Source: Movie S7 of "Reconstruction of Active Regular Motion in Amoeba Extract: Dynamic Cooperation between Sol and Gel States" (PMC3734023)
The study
The authors build a cell-free model of amoeboid movement from Amoeba proteus. An actomyosin fraction (rich in myosin, with moderate actin) is injected into a cytosolic extract (rich in actin, poor in myosin), with ATP. They study its motion and flow properties and compare them with living amoebae.

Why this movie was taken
It is part of the flow measurements on the cell-free system; no intact cell is present. A silicone chamber with a narrow channel opening into a triangular space was immersed in cytosolic extract, and the actomyosin fraction was injected into it. The fraction carries 1 µm fluorescent polystyrene beads (bright spots), which act as flow tracers; actin and myosin themselves are not labelled. Single view of the channel by real-time confocal microscopy. This is one of four runs at different flow speeds, the second fastest (maximum about 155 µm/s). Playback is at normal speed; the frame interval is not stated. Scale bar 50 µm.

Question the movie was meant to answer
How do the beads move at different positions across the channel, and how does their speed vary with position?

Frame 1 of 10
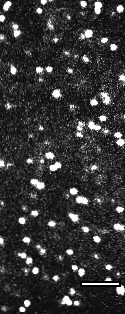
Here the motor and track proteins of *Amoeba proteus* are working without a cell. The injected actomyosin fraction brings abundant myosin and moderate actin, the surrounding cytosolic extract supplies abundant actin, and ATP allows myosin to pull on the filaments. In a living amoeba, a contractile actomyosin cortex is thought to squeeze fluid endoplasm toward the advancing pseudopod, with sol and gel states interconverting as actin networks assemble and break down. This model has no membrane, so it tests how much of that behaviour the proteins can produce themselves.

The beads report how the material deforms in the channel. A simple viscous fluid would give a parabolic speed profile, fastest midway between the walls, whereas a crosslinked or shear-thinning network would give a flatter, plug-like core with the shear concentrated near the walls.

The actomyosin material already fills the field, carrying beads across its full width with no bead-free boundary or obvious contracted clump. Single beads are mixed with touching pairs and small clusters; the faint ones probably lie outside the focal plane, and glare makes all look larger than 1 µm. The unlabelled proteins leave network structure invisible, and one frame cannot yet show direction or speed of flow.

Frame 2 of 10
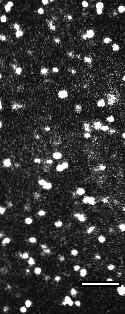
The actomyosin material now flows along the channel in one direction, parallel to the two walls and at very unequal speeds. Beads across the broad middle advance almost together, roughly 10 µm by the scale bar, while those nearest either wall creep only about 2 µm. Most of the slowing is concentrated in a band on each flank, between this core and the slow margins.

In the core, bead pairs keep their spacing and orientation, so the material there is being carried with little internal deformation. This already looks more like a plug than a simple parabola. A crosslinked actin network that shear loosens or thins in the flanking bands would probably behave this way, with stiffer material at the margins that itself slips slowly, since even the outermost beads move.

One step cannot fix the profile, and beads at different depths may move differently. Nor does it show whether myosin contraction or residual injection pressure drives the flow.

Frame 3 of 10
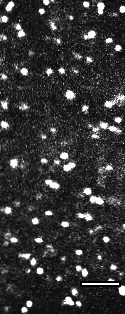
The actomyosin keeps flowing like a plug. Beads across roughly the middle half of the channel again advance about 9 µm, nearly the same as in the last step, while those along both margins move only 1–2 µm. That repeat makes the profile look like a sustained flow rather than a brief jolt.

The shape also argues against a simple viscous fluid. A parabola would slow beads gradually outward from the midline, but here speed stays almost level across the core, then falls by more than half over a few tens of micrometres on each flank. Probably the crosslinked filament network stays intact in the core and yields or thins in these bands.

Two bead pairs deep in the core keep their spacing and tilt. Another, near the core's edge, lengthens along the flow as its fainter member lags, either from local shear or because the beads lie at different depths. Steady speed still does not reveal the driving force.

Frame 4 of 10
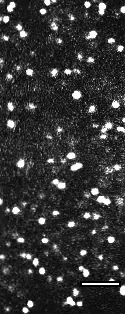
The actomyosin stream holds steady, with most of its core again advancing 9–10 µm in this step, so nothing suggests it is accelerating, stalling or running out of drive. Deep in the core, the tilted pairs keep their spacing, but elsewhere the core is not uniform. Near its middle, two beads advance about 11–12 µm and close on a bead just ahead that moves only about 7.5 µm. Local shortening of the network could do this, but so could beads carried at different depths, and the pairs that keep their spacing argue against general contraction.

The flow now resolves into three zones. Outside the core, each margin creeps as a broad, slow layer (about 1.5–3 µm per step), and the transition is steeper on one flank, where bead movement rises from about 2 to 7 µm within some 15–20 µm. The network probably yields in these narrow bands between two more coherent regions, loosely recalling the fluid endoplasm and stiffer ectoplasm of a living amoeba.

The stretching pair from the last note has now separated, yet its faster bead lies slightly nearer the margin. In-plane shear would predict the reverse, so a depth difference is likelier.

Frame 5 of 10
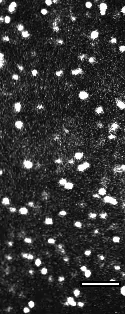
The actomyosin core keeps moving largely as a plug: most beads across about 200 µm of the channel's width advance 9–11 µm, and the pairs deep inside it still hold their spacing and tilt. If the fastest beads are near the reported 155 µm/s, this step lasts roughly 0.07 s, so the margins, creeping 1–3 µm, travel at only about 15–45 µm/s.

Speed also varies among beads at the same distance from the margin. Near the middle of the core, the faster beads close further on the slower one ahead, and a faint bead just behind them moves only about 7 µm. At one edge of the core, a bead advances about 9 µm and closes on a fainter neighbour that moves only about 3 µm. Near the opposite edge, a faint bead lags behind beads closer to the margin. Shear across the width cannot explain this, so the stream probably also slows with depth, toward the chamber floor or roof.

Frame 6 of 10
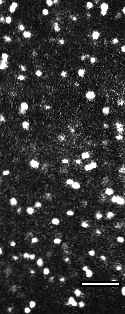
The actomyosin keeps streaming as a steady plug: most beads across about 200 µm of the width advance another 8.5–10 µm, and touching pairs deep inside hold their spacing and tilt. Near the middle of the core, the faster beads have now drawn level with the slower one they were catching, with no sign that they stop there. That fits layers sliding past one another at different depths better than local contraction.

Deformation remains concentrated in the flanking bands. On one side, bead movement drops from about 6 to 2 µm across less than 20 µm; on the other, it falls from about 8 to 2 µm over some 25 µm. A dense group of beads is carried into this second band from upstream at about 5 µm per step, although beads just as far from the margin creep only about 2 µm. Bonds between filaments probably break or rearrange fastest in these bands, letting the core slide past the creeping margins.

In the same band, an elongated bead pair becomes compact, apparently as its rear member catches up. Its beads lie at almost the same distance from the margin, so they probably ride at different depths. A slow bead at the core's opposite edge, outpaced by beads nearer the margin, fits the same explanation.

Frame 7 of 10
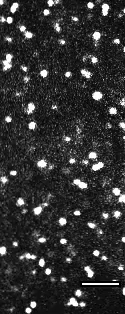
The actomyosin core still slides as one plug, with beads across nearly 200 µm of the width advancing about 9–10 µm and the two tilted pairs at its centre keeping their spacing and angle. Seven frames of near-constant motion suggest a steady balance between the driving force and resistance in the flanks, without revealing whether that force is contraction or pressure.

The flanks, by contrast, visibly rearrange. In one band, the dense bead group advances about 6 µm while beads level with it move under 2 µm, and its outline becomes lobed as its beads begin to part. In the same band, a compact bead pair draws out along the flow, its leading member moving roughly twice as far as the other. This is probably the pair that closed up in the last step, so the faster bead has now passed its partner. The beads lie only a few micrometres apart across the channel, so layers at different depths probably slide past each other there. In the other band, beads at almost equal distances from the margin advance anywhere from 3 to 10 µm. The yielding zone is therefore probably a curved sheet around the core, blurred where the optical section crosses it.

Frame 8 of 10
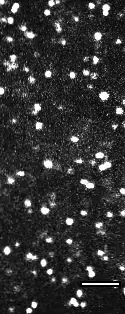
The actomyosin keeps flowing as a plug about 200 µm wide, with core beads advancing another 8.5–10 µm and both tilted pairs holding their angle, so its driving force still shows no decline. Deformation stays in the flanks: bead movement falls from about 9 to 2 µm within some 20–25 µm on one side, but more gradually, over roughly 45 µm, on the other. Unequal filament density, an off-centre stream or a mixture of depths could explain that asymmetry.

The more gradual flank now pulls the dense bead group apart. Its compact outline breaks into several dimmer beads, the front ones moving about 6–7 µm and others about 4 µm. In the same flank, the pair that drew out last step separates, its leading bead moving about 8 µm against 3.5 µm. That bead lies nearer the core, so in-plane shear contributes, but the difference is too large for their few micrometres of lateral separation. The leader also blurs, supporting a depth difference.

In the steeper flank, a tilted pair turns more upright as its core-side bead gains on its margin-side partner by almost 4 µm. The flank's average gradient predicts only about half of that over their 6–7 µm separation, so either slip is concentrated in a thin layer between them or they too ride at different depths.

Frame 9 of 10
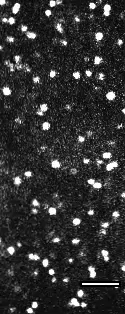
The actomyosin stream still flows as a steady plug. Beads across most of its core advance about 9–10 µm, and both tilted pairs keep their spacing and angle.

The core again shows layering. A faint, ring-like bead, defocused and so at another depth, moves only about 4–5 µm while its sharp neighbours move twice as far. The plug is therefore probably sheared above or below as well as at its flanks.

In the steep flank, the tilted pair turns nearly upright as its core-side bead moves about 5.5 µm against 1 µm. In the other, the separating pair opens further, its leader apparently at core speed and its follower at about 3.5 µm. The dense bead group there is now open and drawn out along the flow, its rear beads falling behind while the front ones still make 5–7 µm. Any bonds holding it together were therefore too weak to resist the shear, unless its beads only overlapped at different depths.

In a channel shallower than it is wide, even a simple viscous fluid gives a flat core. In this study's slowest run, however, the profile across a similar width is rounded, so chamber shape alone is unlikely to explain the plug.

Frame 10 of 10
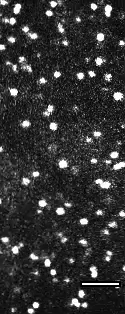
The actomyosin stream ends the clip with its core undiminished, a plug about 200 µm wide whose beads advance 9–10 µm. The margins, creeping about 1–2.5 µm, have slowed by roughly a quarter since the opening steps. The drive on the core is therefore steady over this short sequence, though still unidentified, while the margins seem to be losing their grip on it or stiffening.

The flanks continue to take the deformation. In the steep one, the tilted pair passes upright and leans the other way as its core-side bead moves about 6 µm against under 2 µm. These beads are not bound together: the faster has come from about 35 µm behind since the first frame. In the opposite flank, the former dense group is strung over about 25 µm, and beads only a few micrometres apart across the channel move anywhere from 4 to 9 µm, again implying layers sheared in depth.

The ring-like bead in the core moves only about 2 µm and fades, while several faint beads sharpen yet keep core speed. Some material probably drifts through the focal plane. Together, a coherent core between yielding or slipping bands fits a shear-thinning network.

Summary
The fraction's myosin and moderate actin, with ATP and the extract's abundant actin, form a membrane-free material that streams along the channel. If the fastest beads match the reported 155 µm/s, each step lasts about 0.06–0.07 s and the clip about 0.6 s. The study's other three runs give nearly the same interval from their reported maxima.

From frame 1 to frame 10, the material behaved as three zones. A core about 200 µm wide advanced some 85 µm, largely as a plug whose deep bead pairs kept their spacing and tilt. The outer margins crept only about 11–15 µm. Between them, narrow flanking bands took most of the deformation. There, beads overtook one another, and a dense bead group that entered around frame 5 was pulled apart (clearest in frames 6–10). Probably a crosslinked network holds together in the core and yields or slips in these bands, loosely resembling endoplasm flowing within ectoplasm.

The core neither slowed nor measurably shortened, while the margins slowed by about a quarter. The drive on the core was therefore steady, but the movie cannot separate distant myosin contraction from residual injection pressure.

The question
The movie answers this clearly for the profile's shape and partly for absolute speeds. Beads move one way, nearly parallel to the channel. Most of those across the central 200 µm advance about 9–10 µm per step almost regardless of position, though a minority move 6–8 or 11 µm, probably at other depths. Speed then falls steeply, within about 20–45 µm on each flank, to 2–3 µm at the inner margin and 1–1.5 µm at the outermost beads, about a sevenfold difference overall. The profile is a flattened plug, not a parabola across the width. Comparing frames 1, 3, 6, 8 and 10 shows it throughout.

The interval is inferred, so core speeds near 150 µm/s and margins near 20–40 µm/s are estimates. Shallow chamber geometry alone is unlikely to flatten the profile, because the slowest run (maximum 41 µm/s) is rounded across a similar width. From that run to the fastest, core speed rises about sevenfold but margin speed only about twofold, as expected if the core increasingly slips past the margins. Shear thinning and slip are both likely; this view does not separate them.

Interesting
1. *The material shears in depth.* In the more gradual flank, one bead overtakes another at nearly the same distance from the margin (frames 1–8, merged around frame 6), moving about 9 against 3 µm per step. Mid-core beads also catch a slower one (frames 1–6), and a defocused core bead lags (frames 6–10). The yielding layer probably wraps around the core. Confidence: fairly high. Test: map bead speeds at several depths.

2. *The margins form broad creeping layers that slow while the core does not.* Each is about 70–80 µm wide, and nearly all its tracked beads lose speed. The material may be gelling there, or slip may be uncoupling it from the core. Confidence: fairly high for a distinct layer and for the slowing in this clip, low for the cause. Test: label actin, add severing or crosslinking proteins, and compare a Newtonian fluid in the same chamber.

3. *The core moves without measurable shortening.* Along-flow spacing of the beads tracked throughout stays constant within a few percent, so local contraction probably does not propel it. Confidence: high for the spacing, low for the mechanism. Test: omit ATP or inhibit myosin at matched injection pressure, and image upstream.

